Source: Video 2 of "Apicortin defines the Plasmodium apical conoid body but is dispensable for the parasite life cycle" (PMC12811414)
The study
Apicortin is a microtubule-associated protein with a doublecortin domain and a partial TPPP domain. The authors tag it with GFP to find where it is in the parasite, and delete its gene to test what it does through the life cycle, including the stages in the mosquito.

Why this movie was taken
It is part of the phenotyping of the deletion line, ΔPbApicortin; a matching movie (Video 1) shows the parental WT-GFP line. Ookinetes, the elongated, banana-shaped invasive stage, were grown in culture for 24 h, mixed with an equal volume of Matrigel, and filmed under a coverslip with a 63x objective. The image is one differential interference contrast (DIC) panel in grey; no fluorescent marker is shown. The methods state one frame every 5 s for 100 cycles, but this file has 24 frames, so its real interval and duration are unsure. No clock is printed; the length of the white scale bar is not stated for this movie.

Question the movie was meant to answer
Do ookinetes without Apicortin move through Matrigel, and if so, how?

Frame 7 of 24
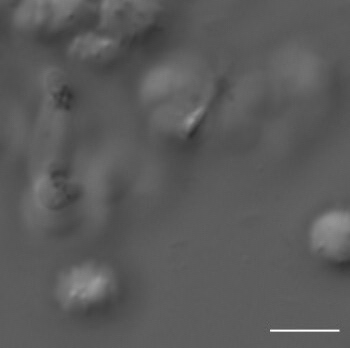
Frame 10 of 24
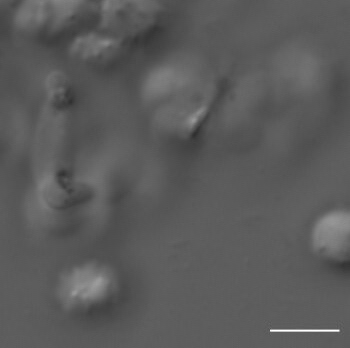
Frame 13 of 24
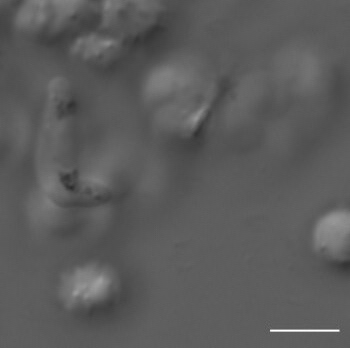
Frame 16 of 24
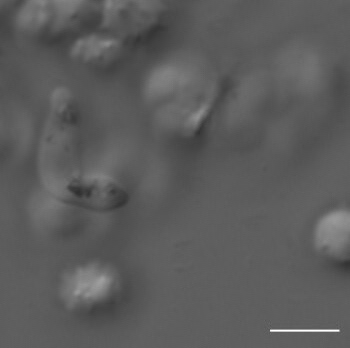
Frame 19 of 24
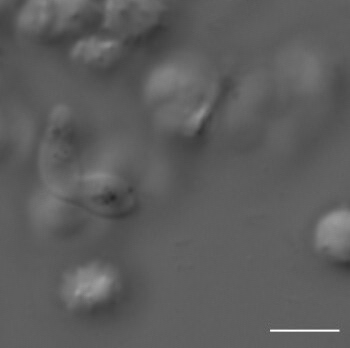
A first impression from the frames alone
The fixed corner coincides with an out-of-focus neighbouring cell, a candidate obstacle. Seen: the ookinete turns by roughly a right angle and feeds its body through a corner that stays nearly fixed. A blurred rounded cell lies at or just beyond that corner throughout, and is still there in frames 22-24 after the parasite has swung away. Known: a gliding parasite follows the surfaces it can grip and is deflected by objects in its path. Inference: the bend may be imposed by contact with this cell, with the parasite sliding over or around it, rather than by a gel pore or by a softer skeleton in the mutant. The notes considered a pore or adhesion but not this cell. Its depth relative to the parasite is unknown.

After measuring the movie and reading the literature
Parasite's right-angle turn beside a blurred cell
In one movie a malaria ookinete slides round a roughly right-angle bend beside a blurred cell, but an ookinete in the companion movie bends as sharply without visibly touching anything, and the blurred cell shows no sign of being pushed, so the movie cannot show that the cell causes the turn.

The deciding test, whether the parasite touches the blurred cell, cannot be run: there is no z-stack and no cell-free control. All that follows concerns one ookinete here and one in Video 1.

The observation is mostly right. After drift removal the blurred cell stays beside the corner in 24 of 24 frames. The body turns 98-101 degrees in 4 of 4 measured frames, while the flank just above the corner shifts only from x 20-22 to 28 px by frame 20. The parasite overlaps the cell in projection from the start, its front is first seen end-on, and it crosses a second blurred patch without visible deflection. The turn therefore has a depth component.

Does the cell cause it? Bend sharpness gives no reason to think so: 69-74 degrees per 60 px here, against 74-75 in the 3 of 3 Video 1 frames without visible contact. In Video 1 a touched red cell is indented and displaced by up to 22 px per axis, and this is still detected after that image is blurred to the present cell's softness or more. The blurred cell here moves at most 2-3 px. A strong sideways push is therefore unlikely; a light touch, or one in depth, is not excluded.

One measurement went against my first reading. If the bend were only the banana shape of the cell, it should travel with it. Instead the visible body is nearly straight before the bend (15 ± 10 degrees, frame 2) and after it (27 ± 13 and 22 ± 11, frames 23-24). An arc seen edge-on could look straight, but a local constraint, whether gel or cell, would also give this. Video 1 is also an imperfect control, because its parasite circles beside a red cell and touches it each lap. I therefore lowered ordinary curved gliding to about 60%, with a local gel constraint at about 22% and the neighbouring cell at about 15%.

Curved gliding is established: wild-type ookinetes follow left-handed helices in Matrigel (PMC4286792). Pillars deflect sporozoites (PMC3116815), so an obstacle is plausible; for ookinetes and blood cells I found no report.

The source paper reports only unaffected shape and motility. Fig 4C shows this field labelled WT-GFP and the Video 1 field labelled ΔPbApicortin, the reverse of the video legends. Figs S1 and S2 and the source data contain no motility data. The label conflict does not affect the obstacle question, but it rules out any mutant-specific reading until it is resolved.

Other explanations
1. Local gel track, pore or adhesion point, about 22%. For: nearly fixed corner; body straight before and after it in projection. Against: no visible constriction; gel structure is invisible in DIC, so untested.
2. The neighbouring cell deflects the parasite (first reader), about 15%. For: it lies on the outer side of the bend, ahead of the original heading; the straightening in a check suits an external constraint equally well. Against: out of focus and overlapped in projection; no bend sharper than in the 3 of 3 no-visible-contact frames of Video 1; no sign of being pushed. Sensitivity test: in Video 1 the touched red cell moves by up to 22 px per axis (search limit) with correlation down to 0.67, and the same method still finds this after that cell is blurred to this cell's edge sharpness or more (gradients 1.93, 1.34 and 0.98: shifts still 22 px, lowest correlation at the sampled frames 0.75-0.84). A blurred cell pushed that hard would therefore have been detected. A light sideways touch, a push in depth, or a cell held firmly by gel would not.
3. Softer skeleton in the mutant, about 2%. Against: bend sharpness equals the other movie; no change in shape, motility or microtubules is reported; genotype labels conflict.
4. Drift or splicing, under 1%: drift is smooth and was removed.

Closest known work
Nearest: PMC4286792 (opened). Same: wild-type ookinetes in Matrigel glide on curved 3D paths, left-handed helix of radius 2.2 µm and pitch 12.6 µm (43 of 52 tracks), with a corkscrew shape. Differs: nothing on neighbouring blood cells in the passages read. What is left as new: only the untested idea that a blood cell can turn an ookinete.
PMC3116815 (opened): micro-fabricated pillars deflect sporozoites; same principle, different stage and hard obstacles.
PMC3402405 (opened): 84% of motile wild-type ookinetes glide helically; IMC1h knockout goes straight with constrictions; no obstacle test for ookinetes in the passages read.
PMC8033522 (opened): ookinete paths adapt to gel stiffness; discussion mentions occasional displacement of a red cell; no deflection by one.
PMC7471008 (opened): spiralling on mosquito midgut.

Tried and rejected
Fixed body shape alone as the full explanation: weakened by the near-straight visible body in frames 2, 23 and 24. Automatic tail and lower-edge tracking jumped between edges and is not used. The blurred-cell sensitivity test uses artificial Gaussian blur, which is only an approximation to DIC defocus. Speed was not calculated (interval unsure); depth was not estimated from blur (no calibration).

